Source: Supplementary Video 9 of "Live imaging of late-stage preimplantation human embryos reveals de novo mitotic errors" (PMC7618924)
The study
The authors electroporate mRNA into donated human blastocysts to label nuclei, film them by light-sheet microscopy, and use a deep-learning pipeline with manual correction to segment and track nuclei.

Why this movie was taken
To follow labelled cells from early to late blastocyst. H2B-mCherry marks chromatin; labelling is mosaic, so not every cell is visible. Top left: axial projection of the fluorescence, masked to the region of interest. Bottom left: segmented nuclei; arbitrary colours, with label colour kept over time to indicate tracks. Centre: number of detected nuclei against time in minutes. Right: lineage tree, drawn as the movie runs; key: blue, trophectoderm (TE, outer layer); red, inner cell; asterisk, apoptosis. Images were taken every 15 min; the plot axis covers about 1,500 min. The scale bar has no printed value (30 µm in the related figure).

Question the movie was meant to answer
Where do the labelled cells and their descendants lie over time, and what becomes of them?

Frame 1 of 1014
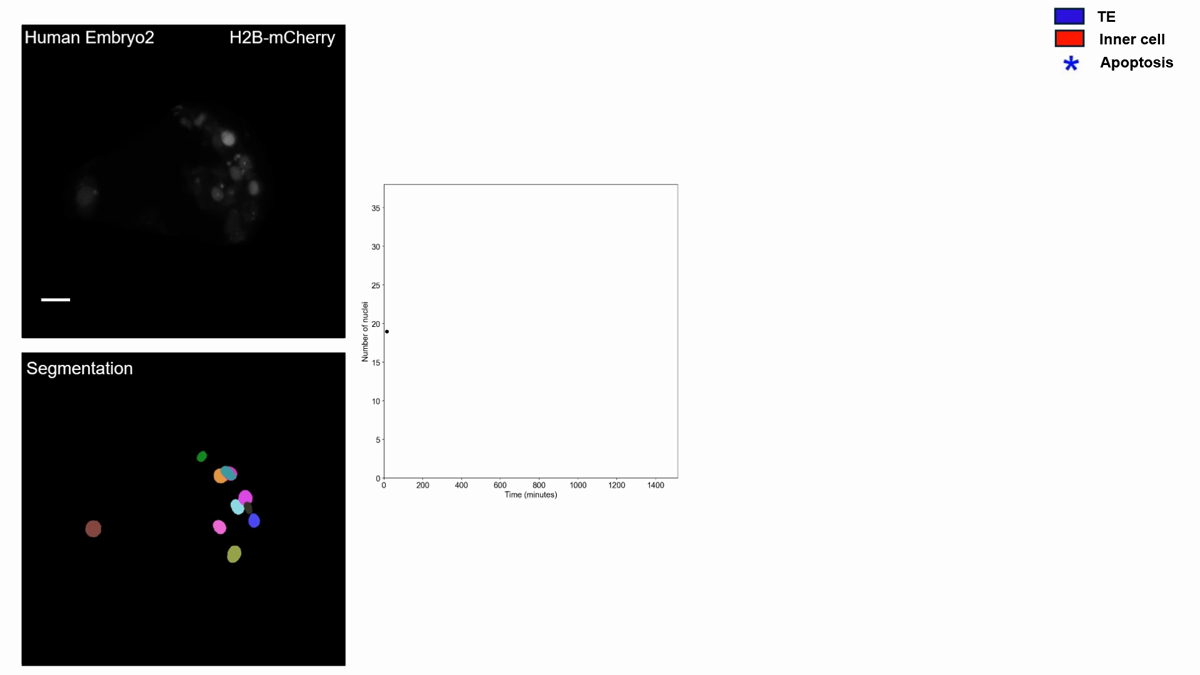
A human blastocyst is a fluid-filled ball of cells. Its outer trophectoderm is an epithelium sealed by tight junctions; it pumps ions inward, water follows, and the blastocoel expands. The inner cells gather against one side of this wall and go on to form epiblast and hypoblast, while trophectoderm contributes to the placenta. Here, cells that took up the electroporated mRNA make H2B-mCherry, which is built into nucleosomes and so marks chromatin through interphase and mitosis. The film asks whether labelled cells and their descendants stay outside, end up inside, or die. Since electroporated mRNA probably reaches outer cells most readily, any labelled inner cell would be especially informative.

At the start, 19 nuclei are counted, though only about a dozen separate objects can be made out in the segmentation, partly because some overlap in projection and probably also because the image is masked to a wedge that leaves out much of the wall. Most labelled cells cluster along one curved side of the embryo, with one nucleus far across from them. The dark gap is probably largely blastocoel, but unlabelled cells could lie there too, so the cluster cannot be taken as the inner cell mass. Nuclei differ in brightness, consistent with unequal mRNA uptake. Small bright specks among them could be condensed or fragmented chromatin, but one frame cannot show death. No lineage has yet been drawn.

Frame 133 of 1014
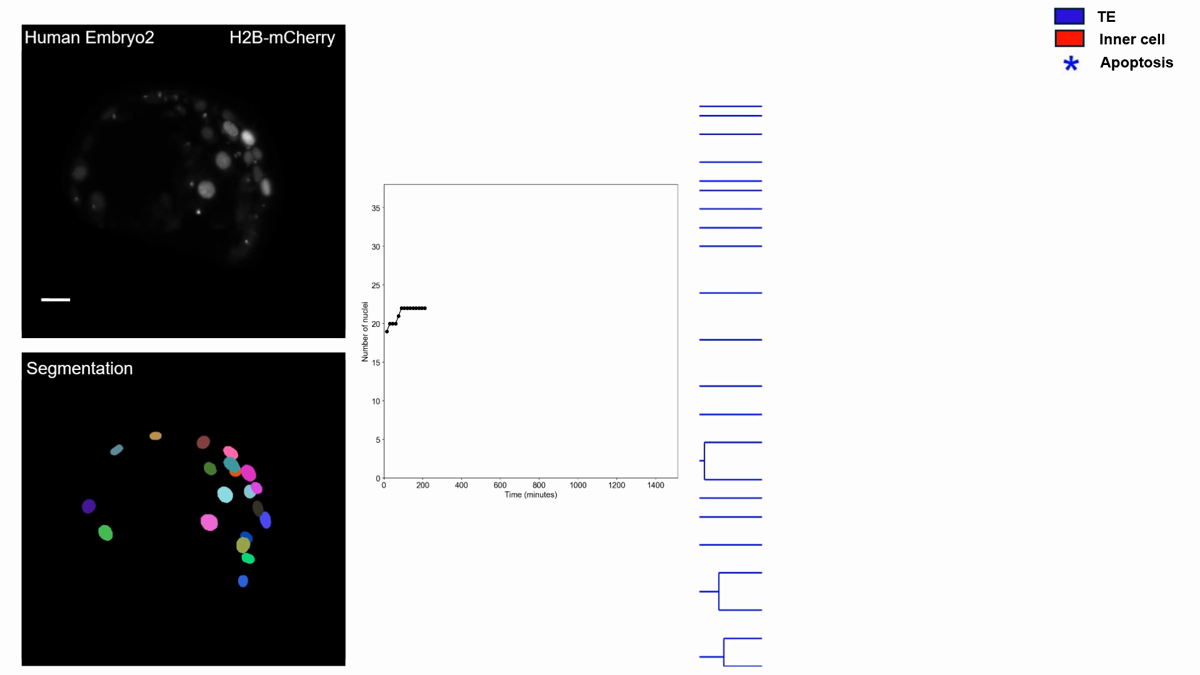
Trophectoderm cells are dividing, and their daughters stay in the outer layer. The clearest case is the isolated cell across the cavity: its chromatin forms a thin plate, as at metaphase, from about 30 to 60 minutes, then separates into two nuclei that round up and enlarge side by side as they return to interphase. A cell in the main cluster also appears to divide soon after. The tree's three forks account exactly for the rise from 19 to 22 nuclei, which is over by about 90 minutes; the count then holds to about 210 minutes, with no apoptosis marked. Every branch is scored TE, so nuclei that look central probably lie on the near or far wall.

Between about 75 and 105 minutes the displayed region widens to take in more of the wall, which is why nuclei appear in previously empty places without matching count increases, and why the dark cavity suddenly looks rounder. After that, the nuclei visible throughout still move apart by about a tenth along both axes, consistent with blastocoel expansion. The brightest nuclei gain roughly half again in intensity, suggesting that H2B-mCherry is still accumulating.

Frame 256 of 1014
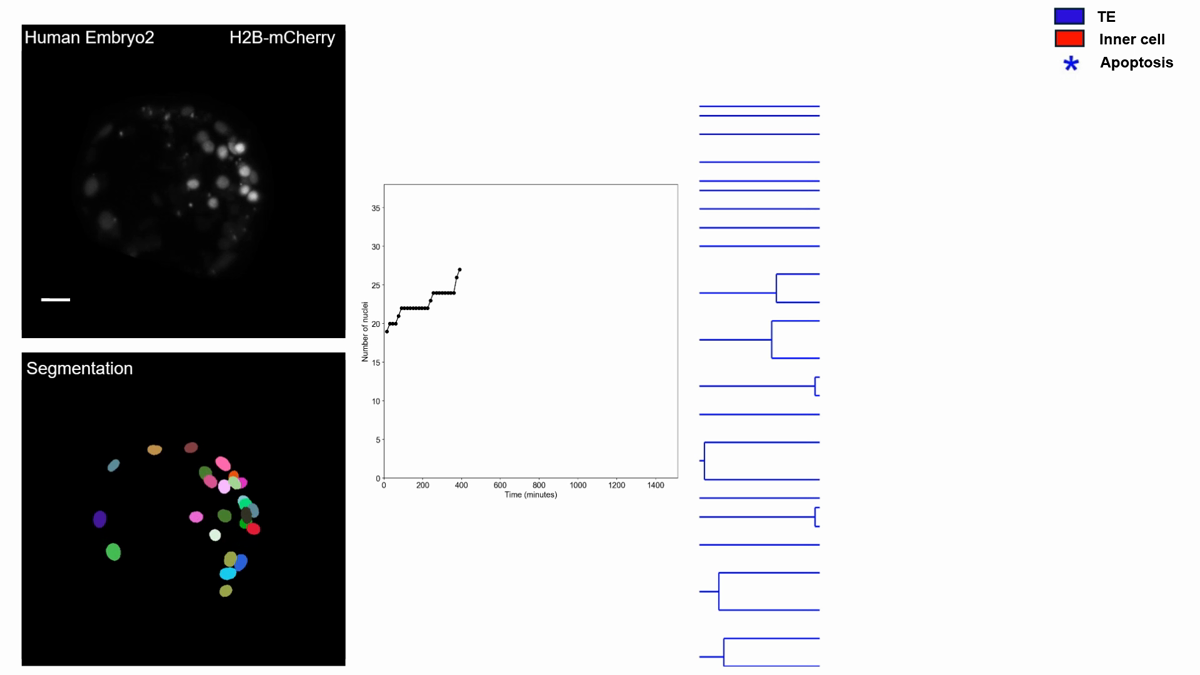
Trophectoderm cells keep dividing, and the blastocyst twice contracts abruptly. A large nucleus projecting over the cavity is replaced by two smaller ones near 250 minutes, as is one within the cluster, taking the count from 22 to 24. The brightest cell of the upper cluster then forms a metaphase bar at 330 minutes and two parallel plates at 345, and its daughters move apart, yet the count does not rise. By 375 minutes a central cell and one at the outer edge also divide, and the count reaches 27 by 390, while the tree shows 26 tips.

The last new label falls on a daughter of the upper-cluster cell, paired with a dim neighbour that shows no mitosis, so that division was probably registered about 45 minutes late and may be credited to the wrong cell. All descendants remain scored TE, and none is marked as dying.

Near 255 and again near 360 minutes the ring of nuclei shrinks by about 9% along both axes within one interval, perhaps a quarter of the enclosed volume, then slowly widens. Nuclei keep their size and both axes shorten, so neither rotation nor magnification explains this; a brief leak or contraction of the wall is likelier. Both events fall among mitoses. In human embryo work, losses below half the volume are called contractions rather than collapses [PMC6993169].

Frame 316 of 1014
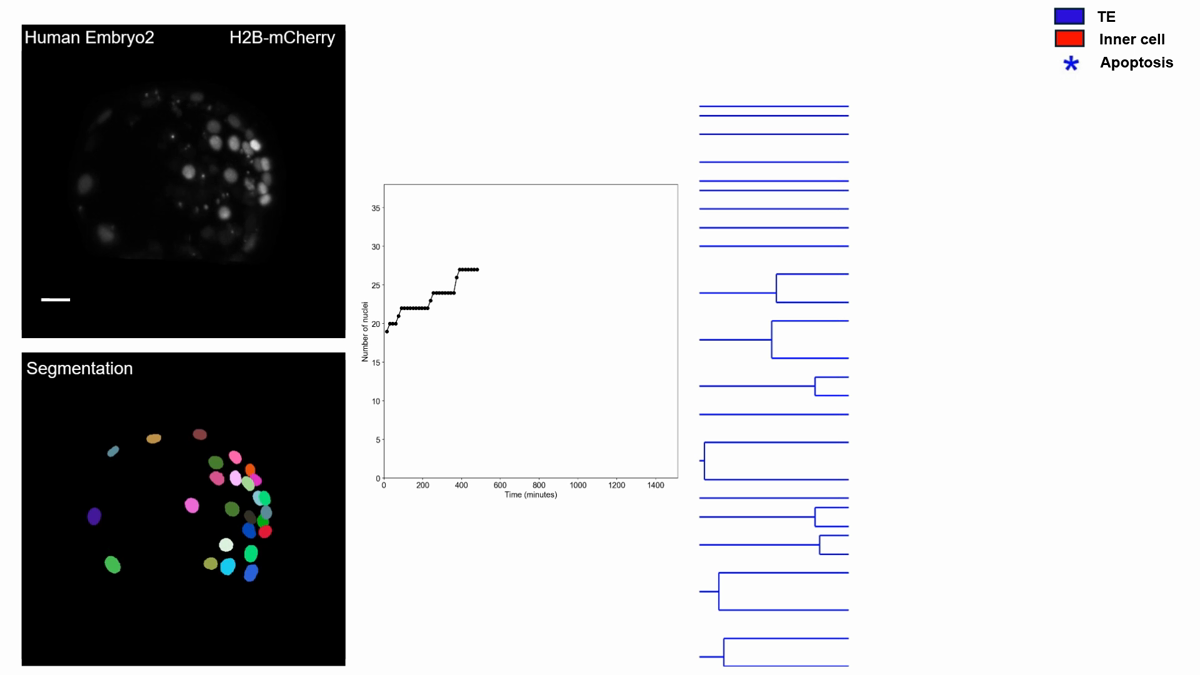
The trophectoderm pauses between rounds of division while the embryo re-expands. The count stays at 27 from about 390 to 480 minutes, with no deaths marked. Earlier plateaus lasted longer, so this is not evidence of arrest. The tree gains the missing fork, dated just after its two neighbours; its 27 tips now match the count, which supports the earlier guess of an undrawn division. Every branch remains TE.

The ring of nuclei gradually widens by about a tenth, reversing the earlier narrowing, and nuclei projecting over the interior generally move apart. That fits blastocoel refilling by ion-driven water influx, stretching the epithelium and carrying its cells outward, although rotation could contribute. In other mammalian blastocysts, cycles of partial collapse and re-expansion are common.

Recently divided cells along the cluster's edge probably decondense their chromatin, as their nuclei become less compact. A segmented nucleus disappears at the lower margin without lowering the count; the image is cut flat there, so this loss is not evidence of death.

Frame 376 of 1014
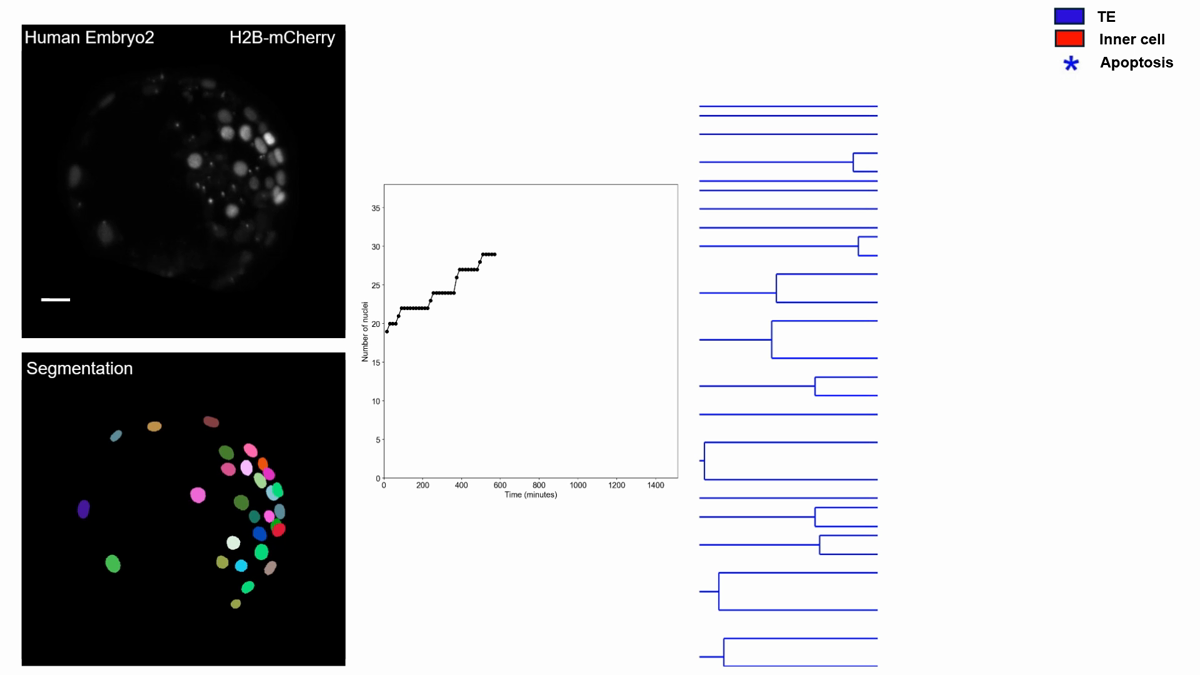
Two more trophectoderm cells divide while the blastocyst keeps expanding. Near 500 minutes a nucleus at the cluster's lower end is replaced by a touching pair, and shortly afterwards one deeper in the cluster gives way to two smaller nuclei. The count rises from 27 to 29 and holds to about 570 minutes. The lower sisters move apart, one staying at the outer edge, yet all four daughters are scored TE. Both forks fall on previously undivided branches, so ten of the 19 starting cells have now divided once and none twice. The earliest daughters have gone about nine hours without dividing again, consistent with a longer cell cycle.

The ring widens by roughly another seventh and spacing within the cluster increases, as expected if blastocoel pressure is stretching the epithelium; rotation could still contribute. Near the end, a nucleus appears below the former flat image edge without raising the count. It was probably already tracked but hidden, supporting the earlier view that the disappearance there was not death. No apoptosis is marked.

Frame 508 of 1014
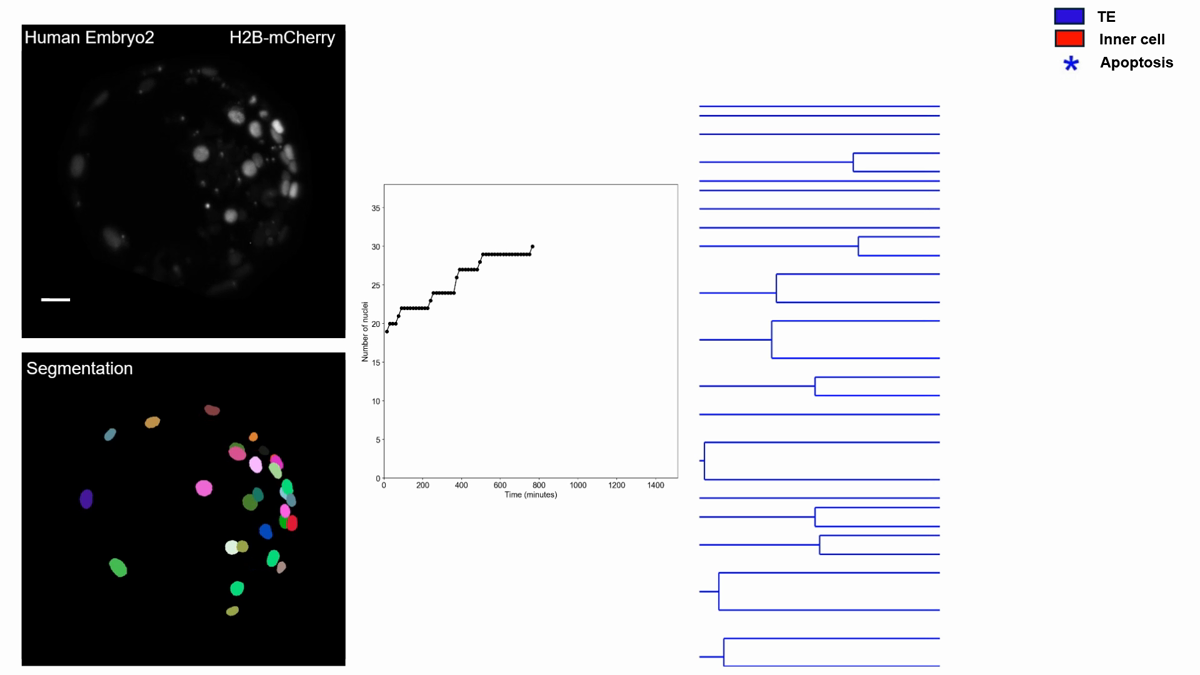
The trophectoderm goes through its longest quiet spell so far, interrupted by a contraction rather than a division. The count stays at 29 from about 510 to 750 minutes, roughly four hours, before reaching 30. At that point a nucleus at the cluster's upper end turns mottled as its chromatin condenses, then gives way to two small, separated ones, as expected of newly re-forming daughters. Its fork is not drawn yet, so whether this is a first or second division remains open. The renewed division argues against a permanent arrest; uneven cell-cycle timing probably explains the gap.

Meanwhile the ring grows by 1 to 2% per interval, but between about 630 and 660 minutes it shrinks by about 9% along both axes, perhaps a quarter of the enclosed volume, and then needs roughly 75 minutes to recover. No labelled cell is dividing then, so this contraction, unlike the two earlier ones, has no visible mitosis beside it; an unlabelled dividing cell remains possible. Two pairs of nuclei draw together in projection as the ring shrinks, and such cells probably sit at different depths. A lower-cluster nucleus shrinks and vanishes without lowering the count, so it was more likely hidden than lost. No apoptosis or inner fate is marked.

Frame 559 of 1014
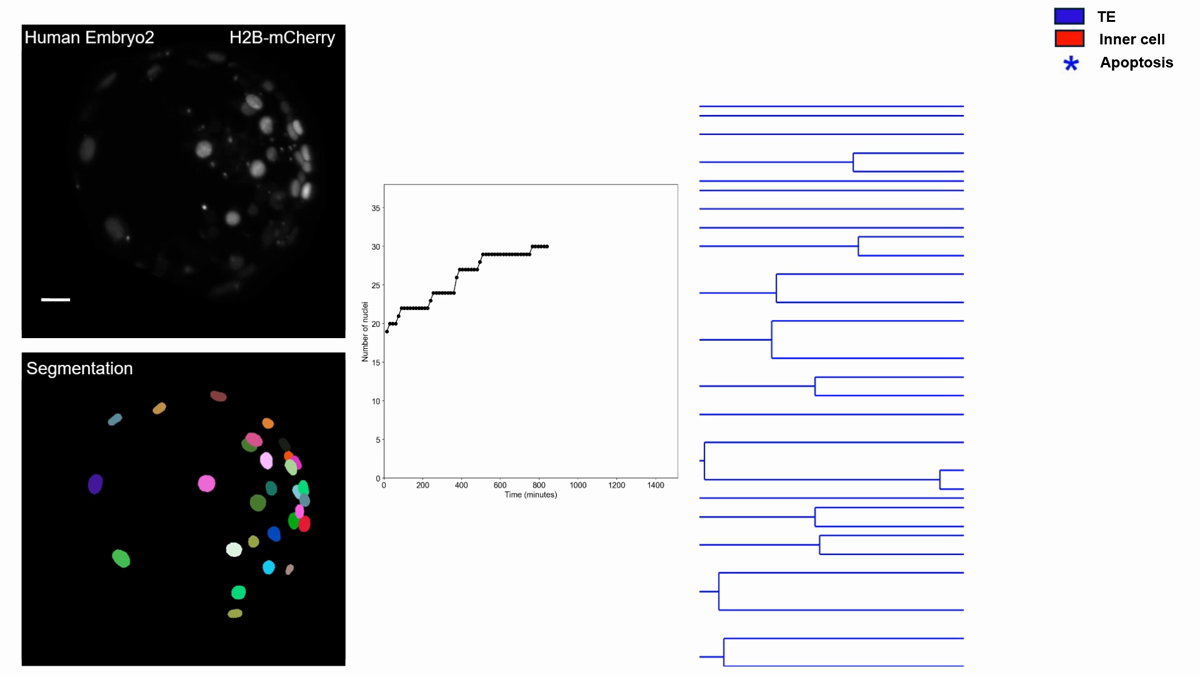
The first trophectoderm cell to divide a second time is now on record. The new fork, dated to about 765 minutes, falls on a daughter born in the film's earliest division, giving it a cell cycle of roughly 12 hours. Its sister remains undivided, as do nine of the 19 starting cells, so these related cells are not cycling in step. The tree's 30 tips match the count, which holds to about 840 minutes, and every branch is still TE, with no apoptosis. The probable new daughters at the cluster's upper end stay separate, and the clearer one enlarges, consistent with nuclear re-formation.

The ring lengthens by a little under a tenth along one axis but barely along the other, while the pairs that had drawn together move apart. Slight blastocoel expansion with rotation would explain both. In the lower cluster one nucleus appears beside another that then vanishes; the unchanged count argues for altered visibility or tracking, not birth and death.

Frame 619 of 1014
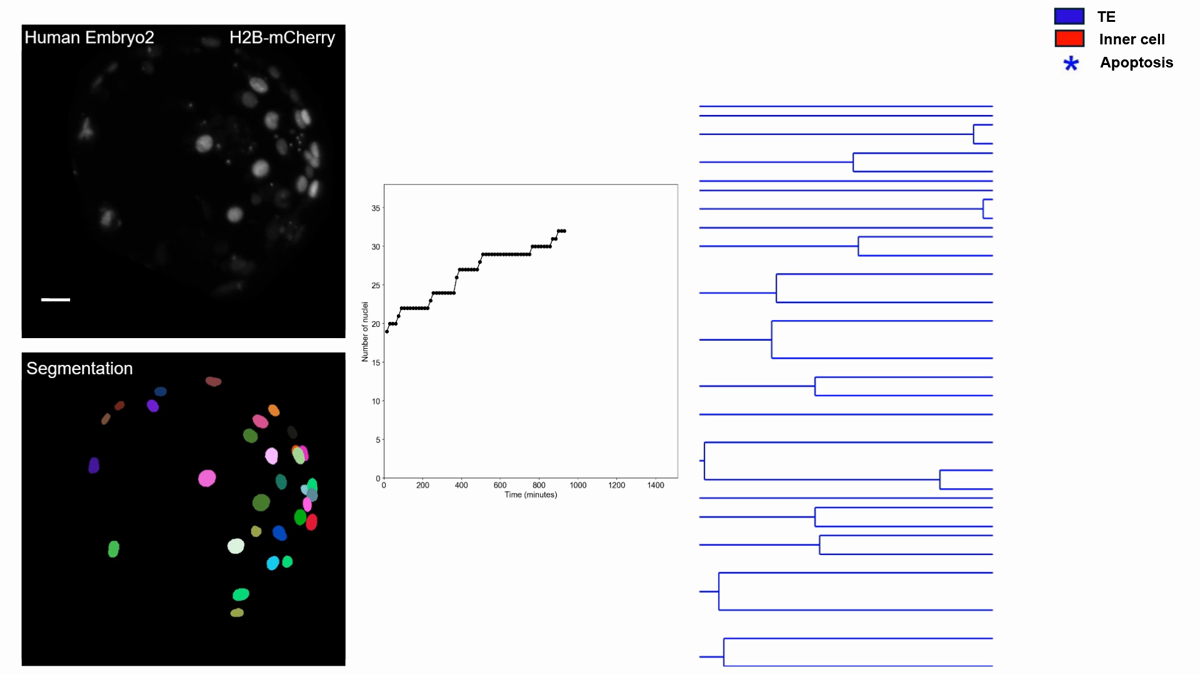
Two more trophectoderm cells divide, this time in the sparsely labelled wall away from the main cluster. One nucleus gives way to a pair near 870 minutes and its neighbour near 900, taking the count from 30 to 32. The second pair starts end to end along the embryo's margin and then separates, as expected of division within the epithelial plane. The first pair is offset toward the interior in projection, but it too is scored TE. Both forks fall on undivided branches, so 12 of the 19 starting cells have now divided.

The two isolated cells across the cavity are probably entering mitosis: late in the interval their H2B-mCherry turns irregular and clumpy, and one nucleus narrows and brightens, consistent with chromatin condensation. Early fragmentation could look similar, but no apoptosis is marked and neither nucleus has split.

The ring widens by about 5%, consistent with slow blastocoel expansion. One lower-cluster nucleus appears and another vanishes without a matching count change, again suggesting altered visibility or tracking.

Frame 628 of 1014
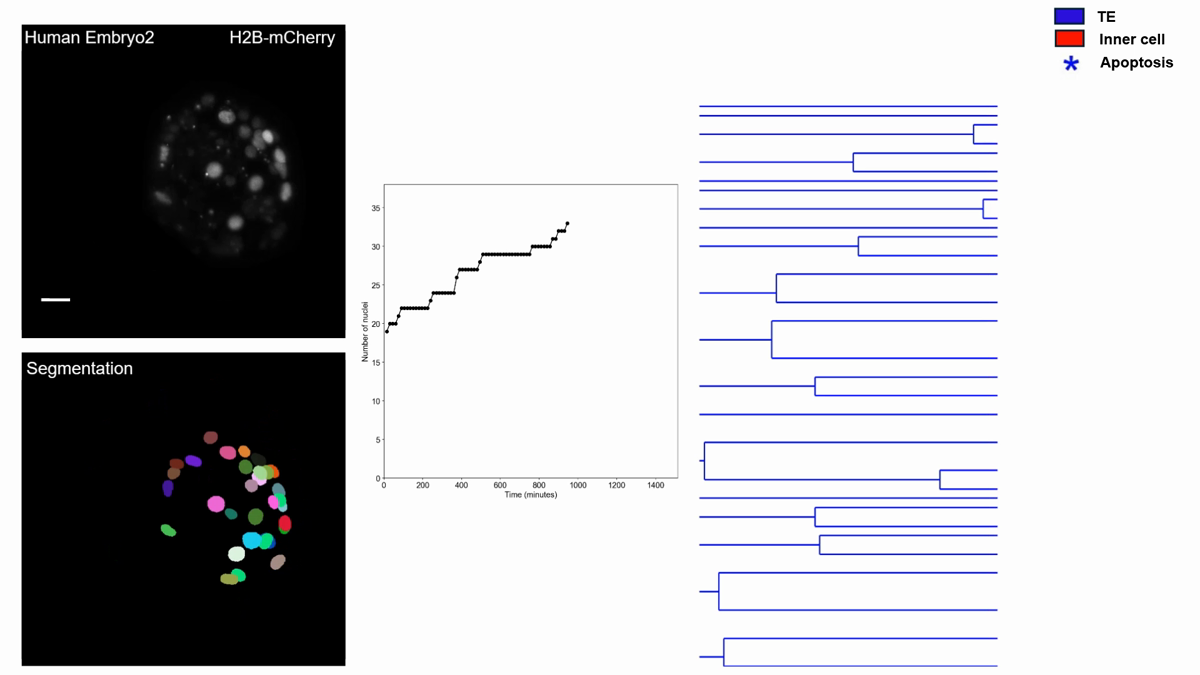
The blastocyst abruptly collapses: within about one 15-minute imaging interval, the ring of trophectoderm nuclei shortens by about 45% along one axis and 40% along the other. If depth shrinks similarly, about four fifths of the enclosed volume is lost, far more than in the earlier contractions. Rotation cannot easily explain shortening in both directions, and stopping the ion pumps alone would probably act too slowly. More likely, fluid escapes through a transient leak in the tight-junction seal while the stretched, actomyosin-bearing epithelium recoils. In mouse blastocysts, trophectoderm mitosis can open such leaks. Here the two suspected mitotic cells across the cavity are still single, and the chromatin of the lower one now forms a narrow bar, as at metaphase, which makes that cause plausible but unproven.

Labelled cells keep broadly the same order around the ring but crowd together, and several nuclei look rounder and larger, consistent with a less stretched wall. This crowding is not internalisation, since every branch remains TE, and no apoptosis is marked.

The count rises to 33 without a new fork. The upper cluster gains a label there, but no small new pair or split nucleus is visible, so a mistaken track through the collapse is as likely as a division.

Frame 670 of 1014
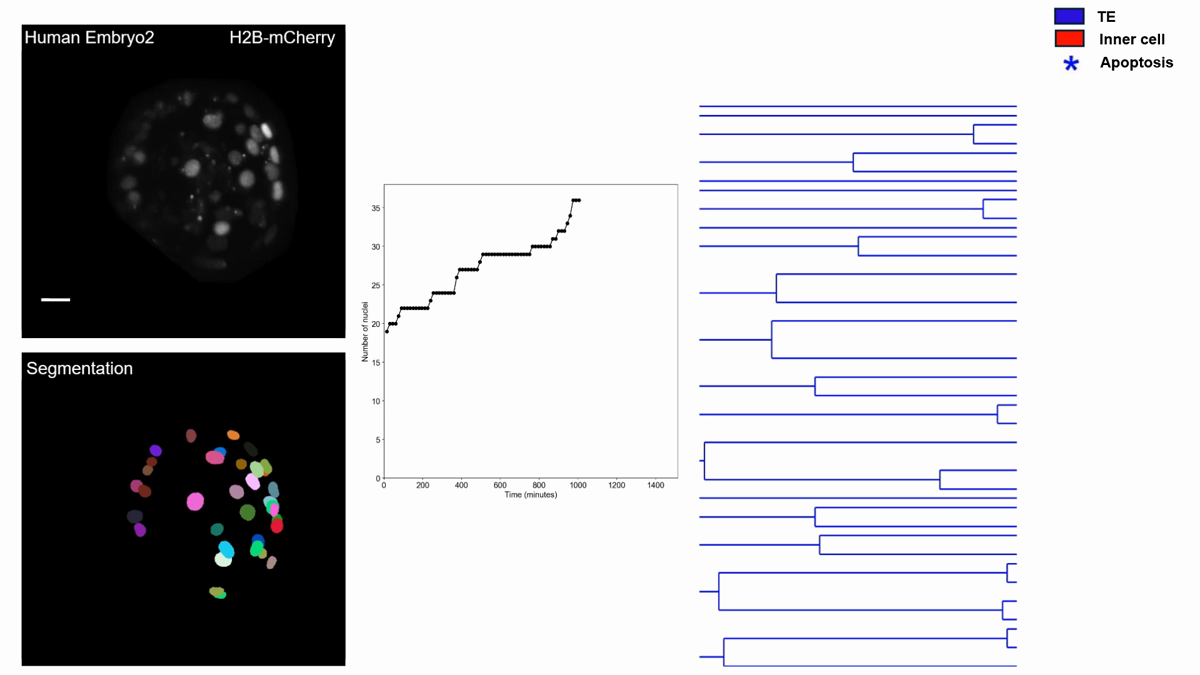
The trophectoderm reseals and refills while a burst of mitosis finishes. The ring of nuclei widens by about a fifth and lengthens by a tenth within some 45 to 60 minutes, still well short of its pre-collapse size. Refilling this soon implies that any leak was brief and that ion-driven water influx persists.

Both suspected mitotic cells across the cavity have now divided, confirming that their clumpy H2B-mCherry was chromatin condensation rather than early death. The upper one was already clumpy by about 900 minutes and its chromatin separates only by 975, longer than the half hour or so that the central cell needed earlier. One of its daughters is dimmer, with small bright specks beside it, possibly lagging chromatin. Another cell in the upper cluster also condenses and gives way to two smaller nuclei.

The count reaches 36 and holds. Four new forks account for this. Three are second divisions, two of them on sister branches within about 15 minutes of each other, probably the isolated pair, giving cycles of roughly 15 hours. The fourth, a first division dated to the collapse itself, falls on a bright upper-cluster nucleus that stays whole, so it may be a tracking slip. Mitosis therefore spanned the collapse, which keeps a division-linked leak plausible without proving cause. Every branch stays TE, with no apoptosis marked.

